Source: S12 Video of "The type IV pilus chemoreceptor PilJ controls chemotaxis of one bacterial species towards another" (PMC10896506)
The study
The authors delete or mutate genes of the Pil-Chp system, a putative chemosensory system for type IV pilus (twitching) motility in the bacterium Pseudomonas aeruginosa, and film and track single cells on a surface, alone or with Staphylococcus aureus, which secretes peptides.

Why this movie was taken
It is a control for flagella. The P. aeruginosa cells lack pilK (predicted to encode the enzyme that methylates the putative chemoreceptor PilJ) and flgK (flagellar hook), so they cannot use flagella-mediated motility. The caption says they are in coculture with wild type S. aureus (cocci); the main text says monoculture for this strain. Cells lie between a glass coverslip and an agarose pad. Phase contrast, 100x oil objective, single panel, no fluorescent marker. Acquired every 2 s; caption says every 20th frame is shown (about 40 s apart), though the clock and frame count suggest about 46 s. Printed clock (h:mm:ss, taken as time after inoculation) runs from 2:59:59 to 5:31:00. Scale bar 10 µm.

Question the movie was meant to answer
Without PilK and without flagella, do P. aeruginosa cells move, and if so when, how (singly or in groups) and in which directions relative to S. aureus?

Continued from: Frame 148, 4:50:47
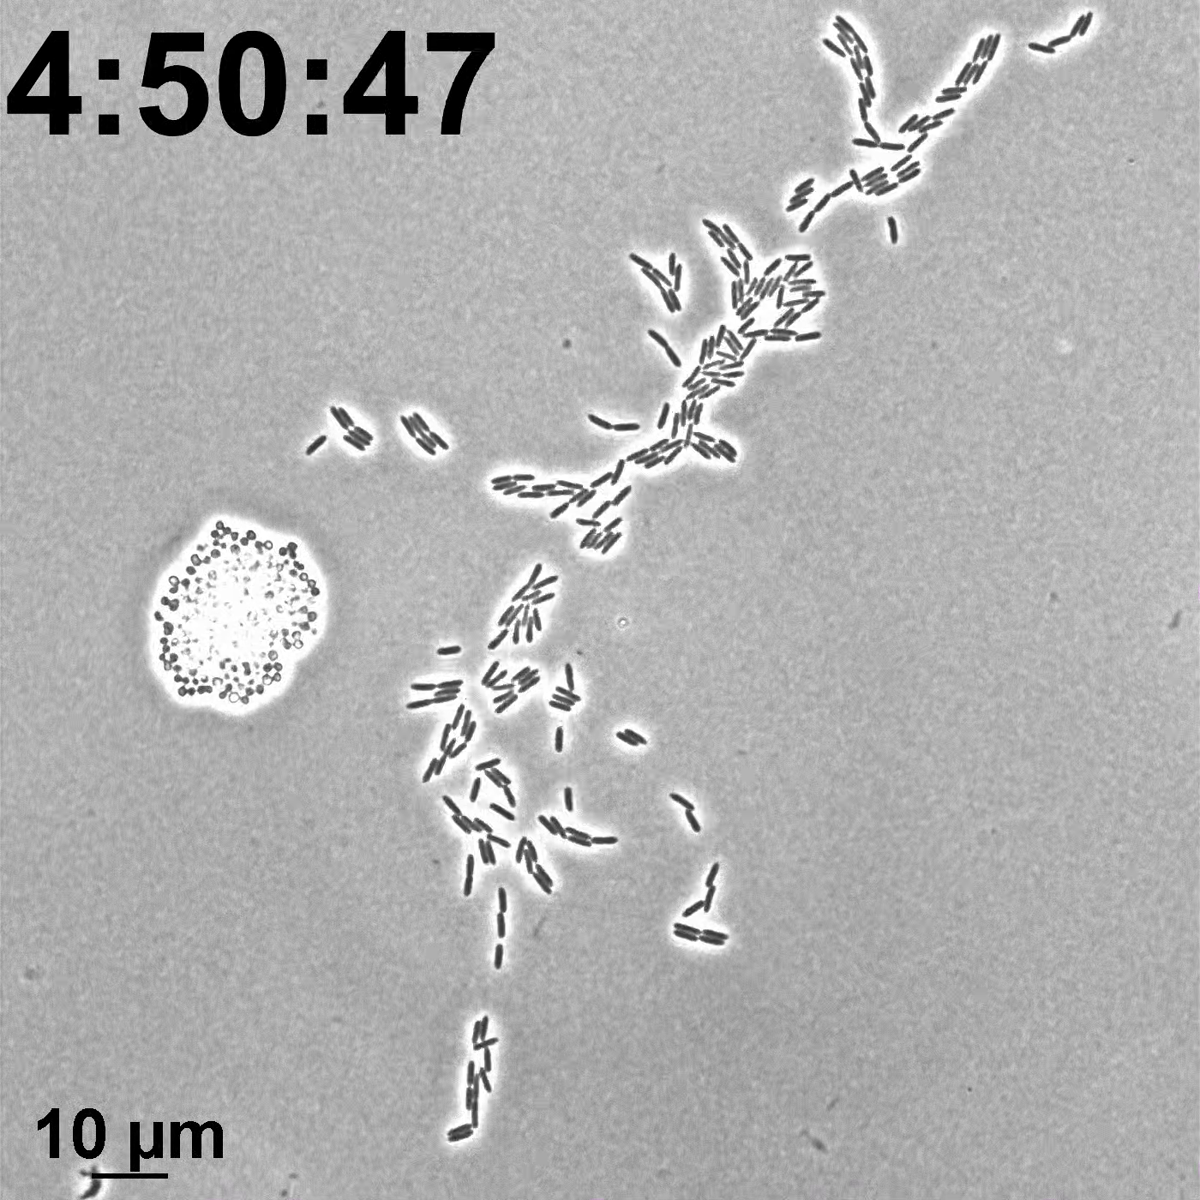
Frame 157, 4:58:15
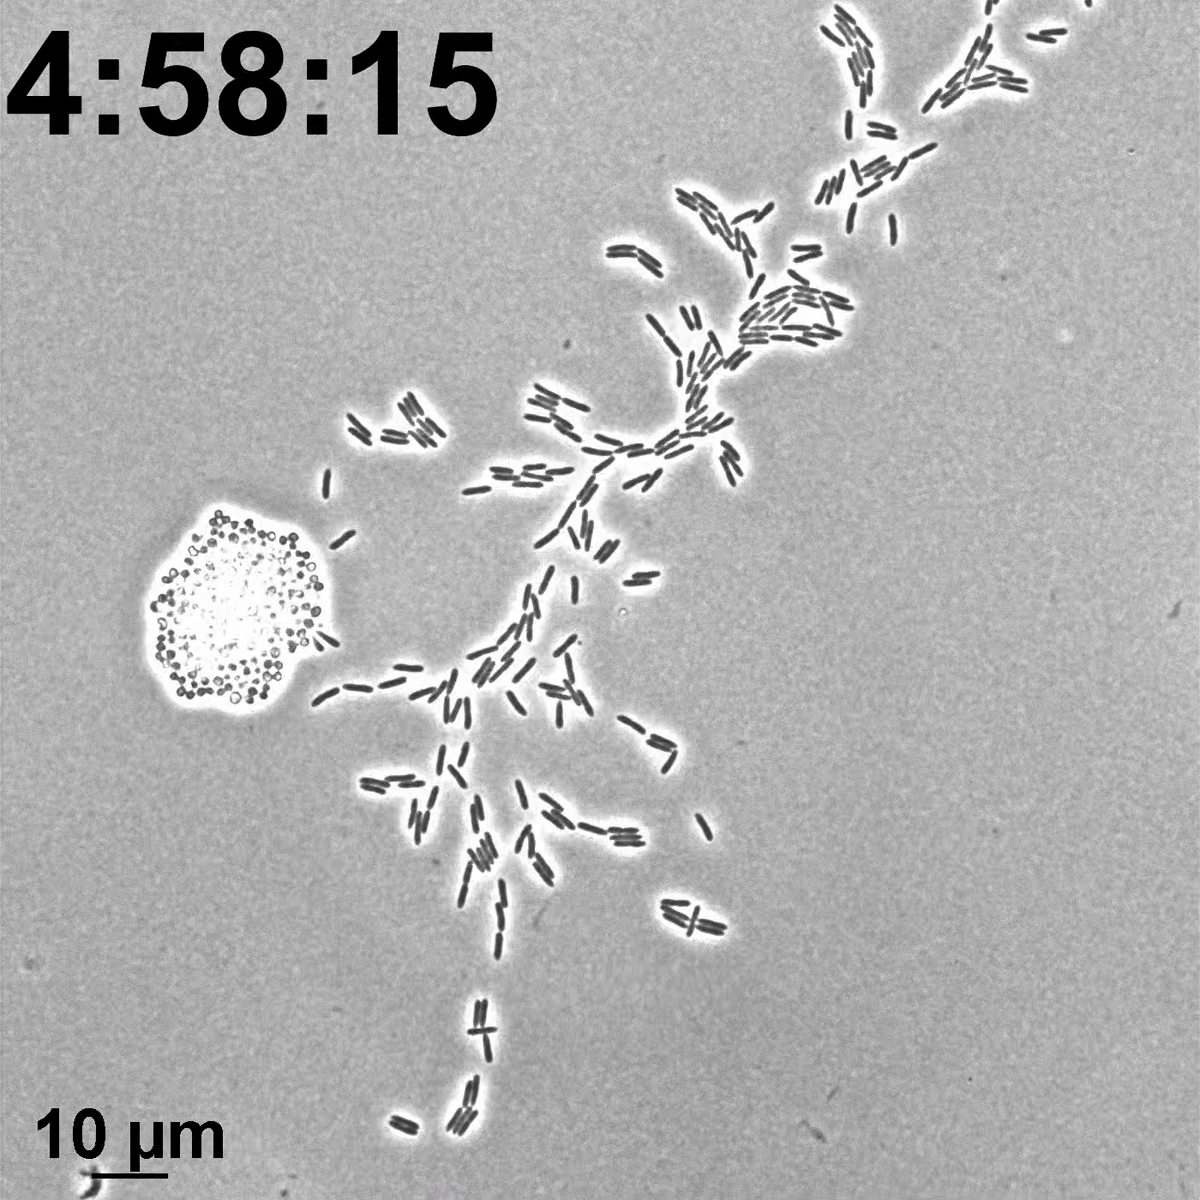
Single *P. aeruginosa* rods now reach *S. aureus*, the first contact in this movie. A lone rod below the third raft's route speeds up across the gap, covering its last 7–8 µm in 45 s to lie among the outermost cocci by 4:53:46. It then stays at that spot for at least three minutes. The rod leading the upper clump runs as fast, roughly 10 µm in 46 s, reaching the edge by 4:55:17. It lies along the cocci at 4:56:02, but stands off the edge 45 s later. By 4:58:15 two short rods sit there, perhaps after division, while two more touch farther down and a file of rods extends to within a few micrometres. One arrival therefore stays put and the other moves on.

Such fast runs by lone cells fit pilus bouts and show that crossing needs no raft. Converging approaches by separate routes weaken my "undirected" reading: a response to secreted peptides is now plausible. Chance encounter remains possible, because other rods still spread elsewhere. Meanwhile, colony rods stream into the second raft, relinking it to the loosening groups beyond.

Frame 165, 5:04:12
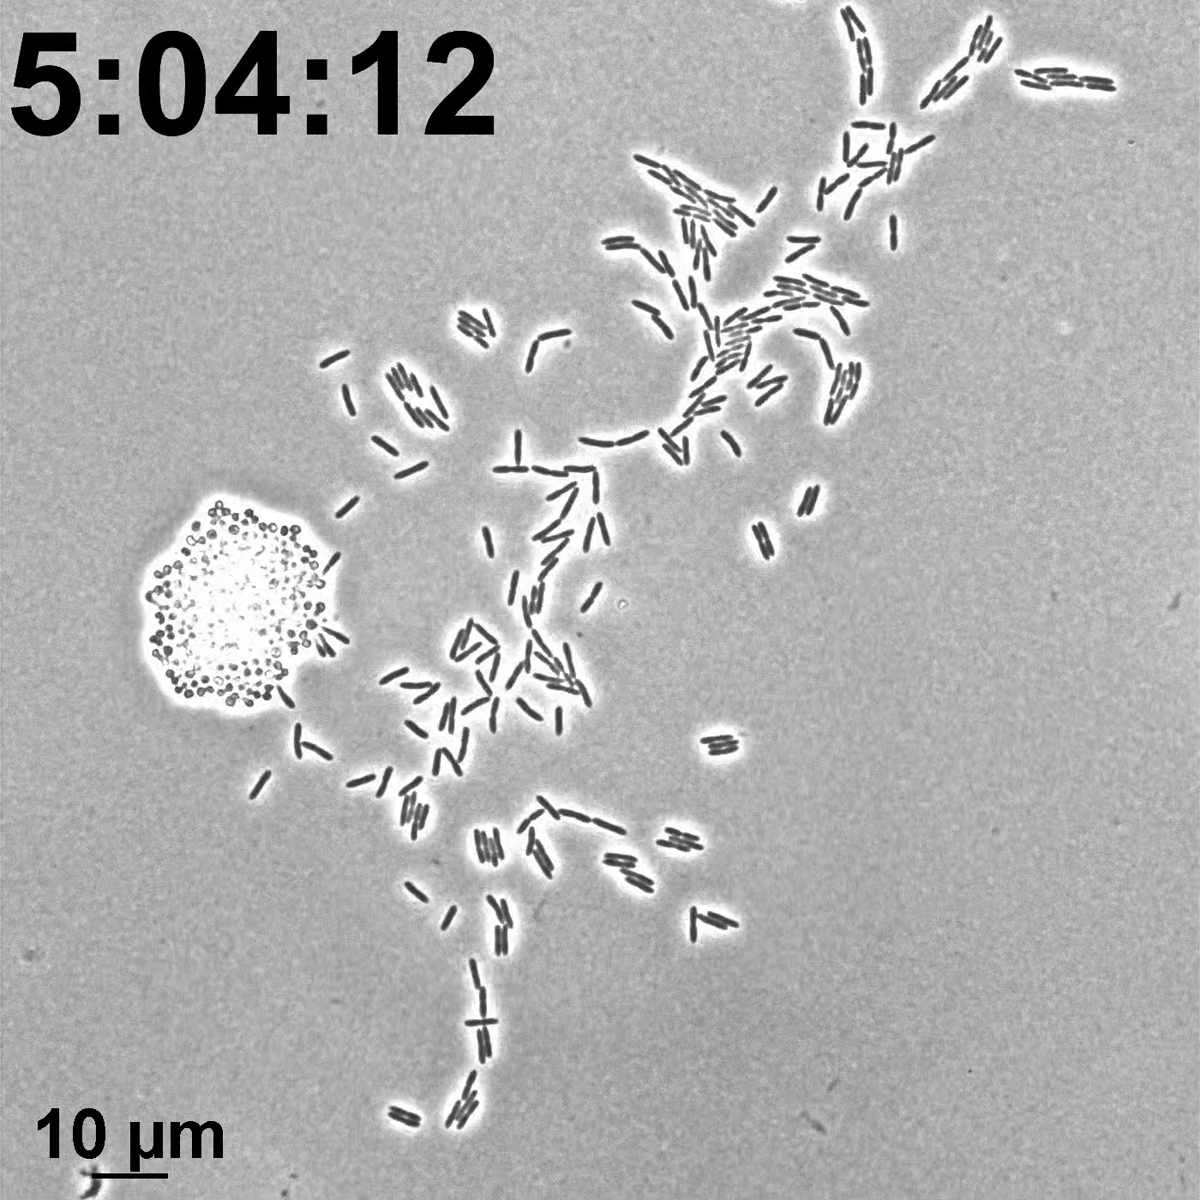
*P. aeruginosa* is changing from rafts to singles and pairs, most clearly beside *S. aureus*. The file that had nearly reached the cocci comes apart within about two minutes: one rod ends at the cluster's lower edge, a V-shaped pair lies just short of it, and another single is farther out, past the cocci. The upper clump also sheds scattered singles. Pilus pulling in differing directions probably overcomes weak cell-to-cell contacts.

Perhaps five rods now touch or nearly touch the cluster, all on the colony-facing side. Attraction could produce this, but so could random arrivals that slow or stick on contact. The cocci remain tightly packed, with no visible invasion.

Movement elsewhere still argues against a uniform response: a pair travels away from *S. aureus* at about 5 µm per minute, meets another pair, then they separate. The bridge to the second raft breaks by 5:01:58 and is refilled by rods by 5:03:27, so these links are transient.

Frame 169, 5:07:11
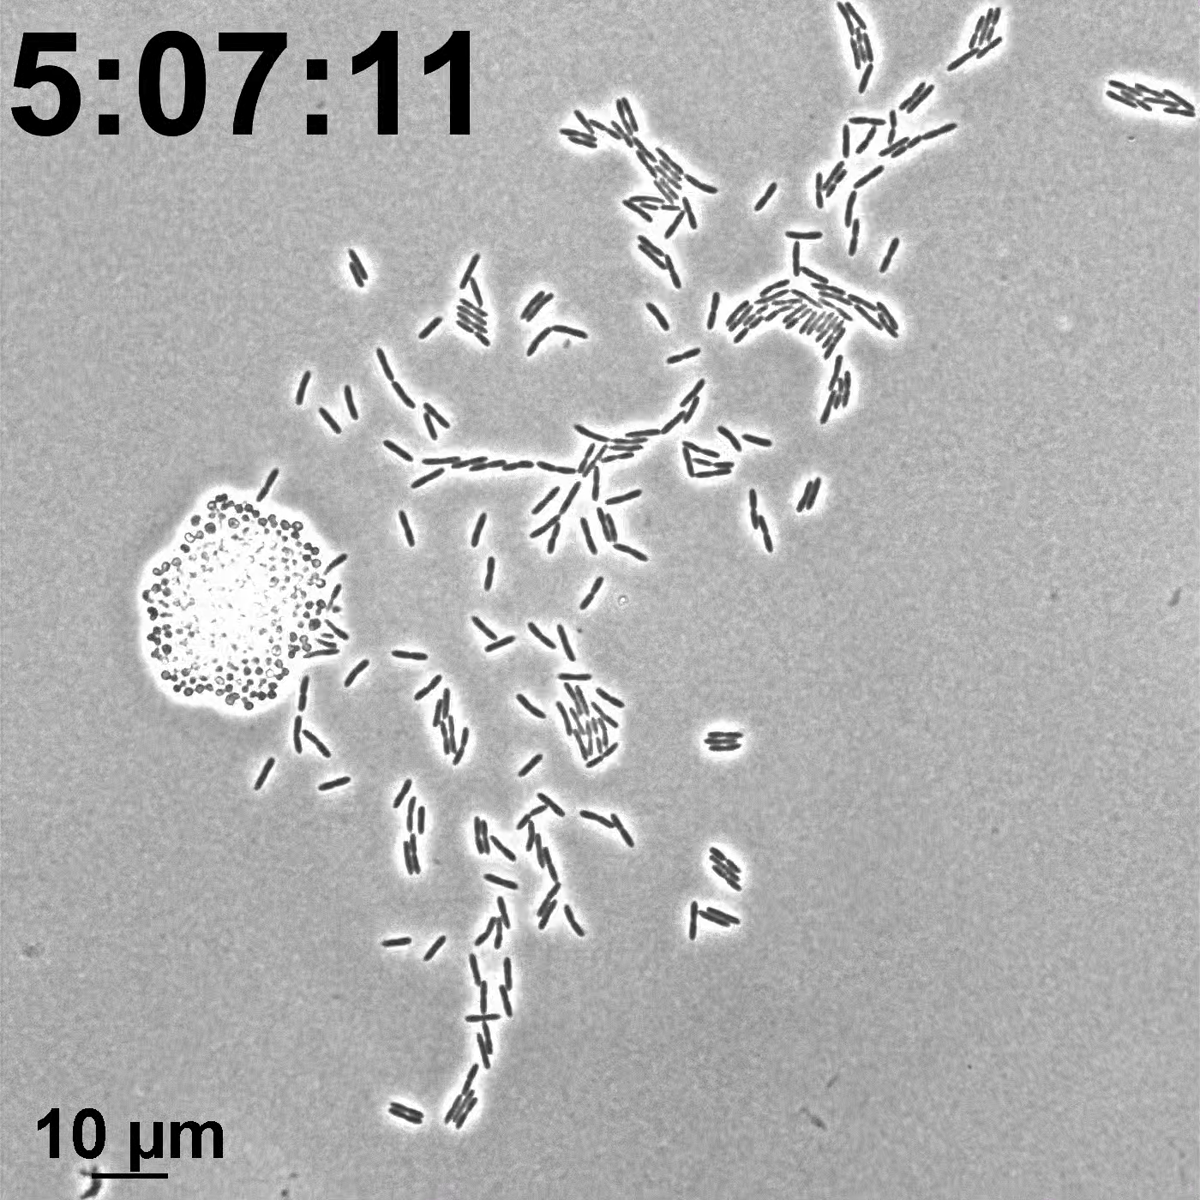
The *P. aeruginosa* network is pulling apart in several directions, with local regrouping. The bridge to the second raft opens by 5:05:42 and is not refilled. Beside it, a short double file slides out into a thin, staggered chain, its tip advancing about 7 µm toward *S. aureus* between 5:06:27 and 5:07:11 to meet a waiting pair. Pili at the front probably pulled while rods behind slipped past one another. By 5:07:11 the chain's own link to the main colony has parted.

A single rod crosses to the cocci by 5:05:42, then moves round to their upper edge, so first contact does not necessarily hold a cell fast. Other rods cluster on the colony-facing edge, without clear entry.

Meanwhile, the colony's upper lobe detaches, and the far raft travels about 11 µm away from *S. aureus*. Attraction therefore remains plausible only for nearby cells. The shift to singles is not one-way: some rods below pack into a block of about ten.

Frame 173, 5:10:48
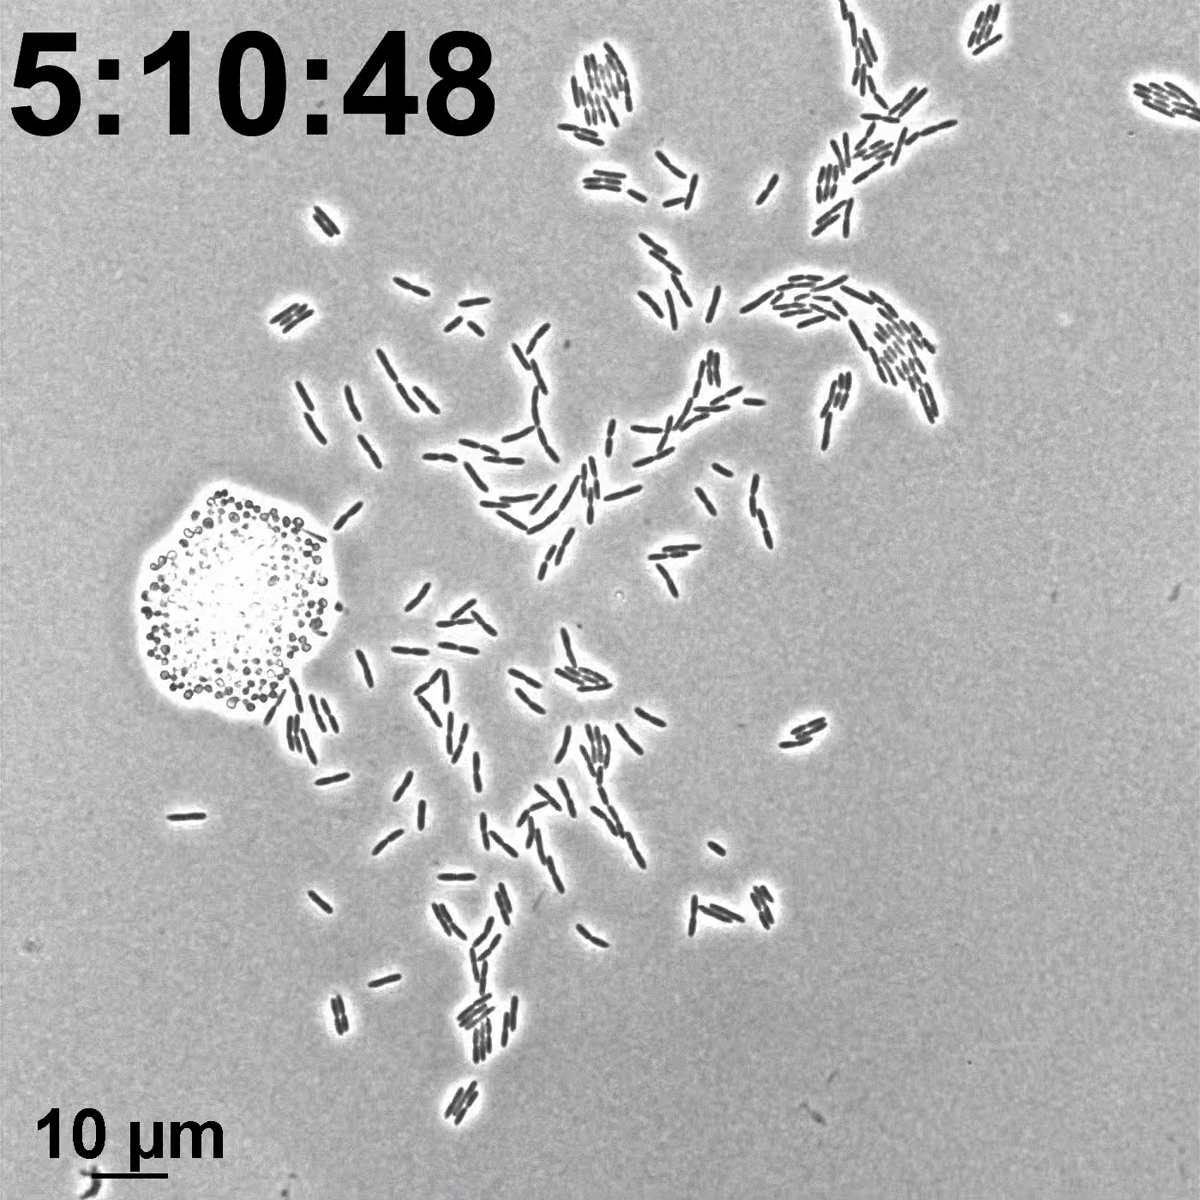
*P. aeruginosa* now travels in short bouts, with groups breaking and reforming within minutes. The chain's leading end draws back and its rear thickens by 5:07:55. By 5:08:39 it has split, and its rear file reaches the main colony again. That file has separated by 5:10:05, and the halves are linked in a curved network at 5:10:48. Opposing pilus pulls probably transfer cells between weak contacts. The block of about ten also loosens, so its packing was temporary.

At *S. aureus*, the colony-facing edge empties while half a dozen rods gather at the lower edge: arriving cells do not simply stick. A thin rod lies among the outermost cocci at the upper edge, possibly the start of entry, though the halo obscures its position.

Nearby cells do not share one heading. A single rod passes below the cluster at about 3–5 µm per minute and keeps going. A trio peels off a small group above it and runs at roughly 8 µm per minute, obliquely, so that it is also closing on the cluster's upper side. The main colony's arch and upper lobe spread away from the cocci. Attraction could bias some cells, but it is not general.

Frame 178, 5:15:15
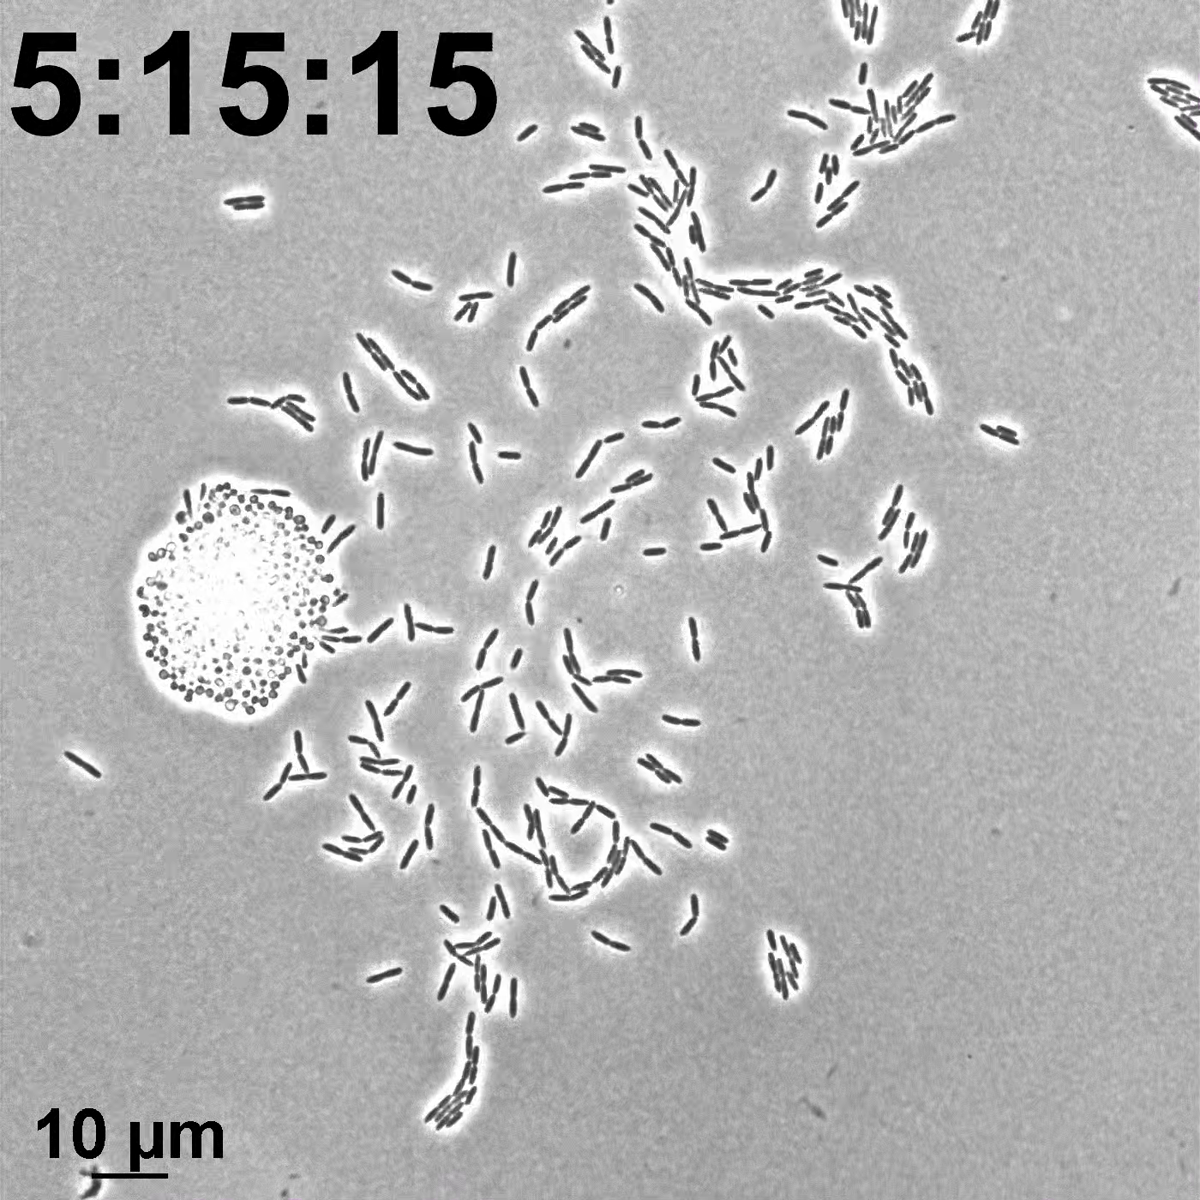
*P. aeruginosa* is now exchanging cells at the *S. aureus* border. The half-dozen rods at the lower edge pull back about 5–7 µm by 5:12:17, then stall as a splayed group. Rods meanwhile collect along the colony-facing edge, and others reach the upper edge by 5:13:02. By 5:15:15 several lie among or against the outermost cocci, some pointing inward, strengthening the case for shallow entry; the cocci's packing is barely disturbed.

The trio above the cluster turns and heads toward the upper edge by 5:12:17 and probably supplied those arrivals. Such turning favours a response to *S. aureus*, though the departures and a single rod still travelling outward past the cluster argue against simple capture.

Away from the cocci, the curved network straightens into a chain, then breaks into small groups. The main colony's arch thins as rods stream along it, building a new branch at one end and shedding a raft at the other. Pilus bouts probably redistribute cells faster than weak contacts can hold them.

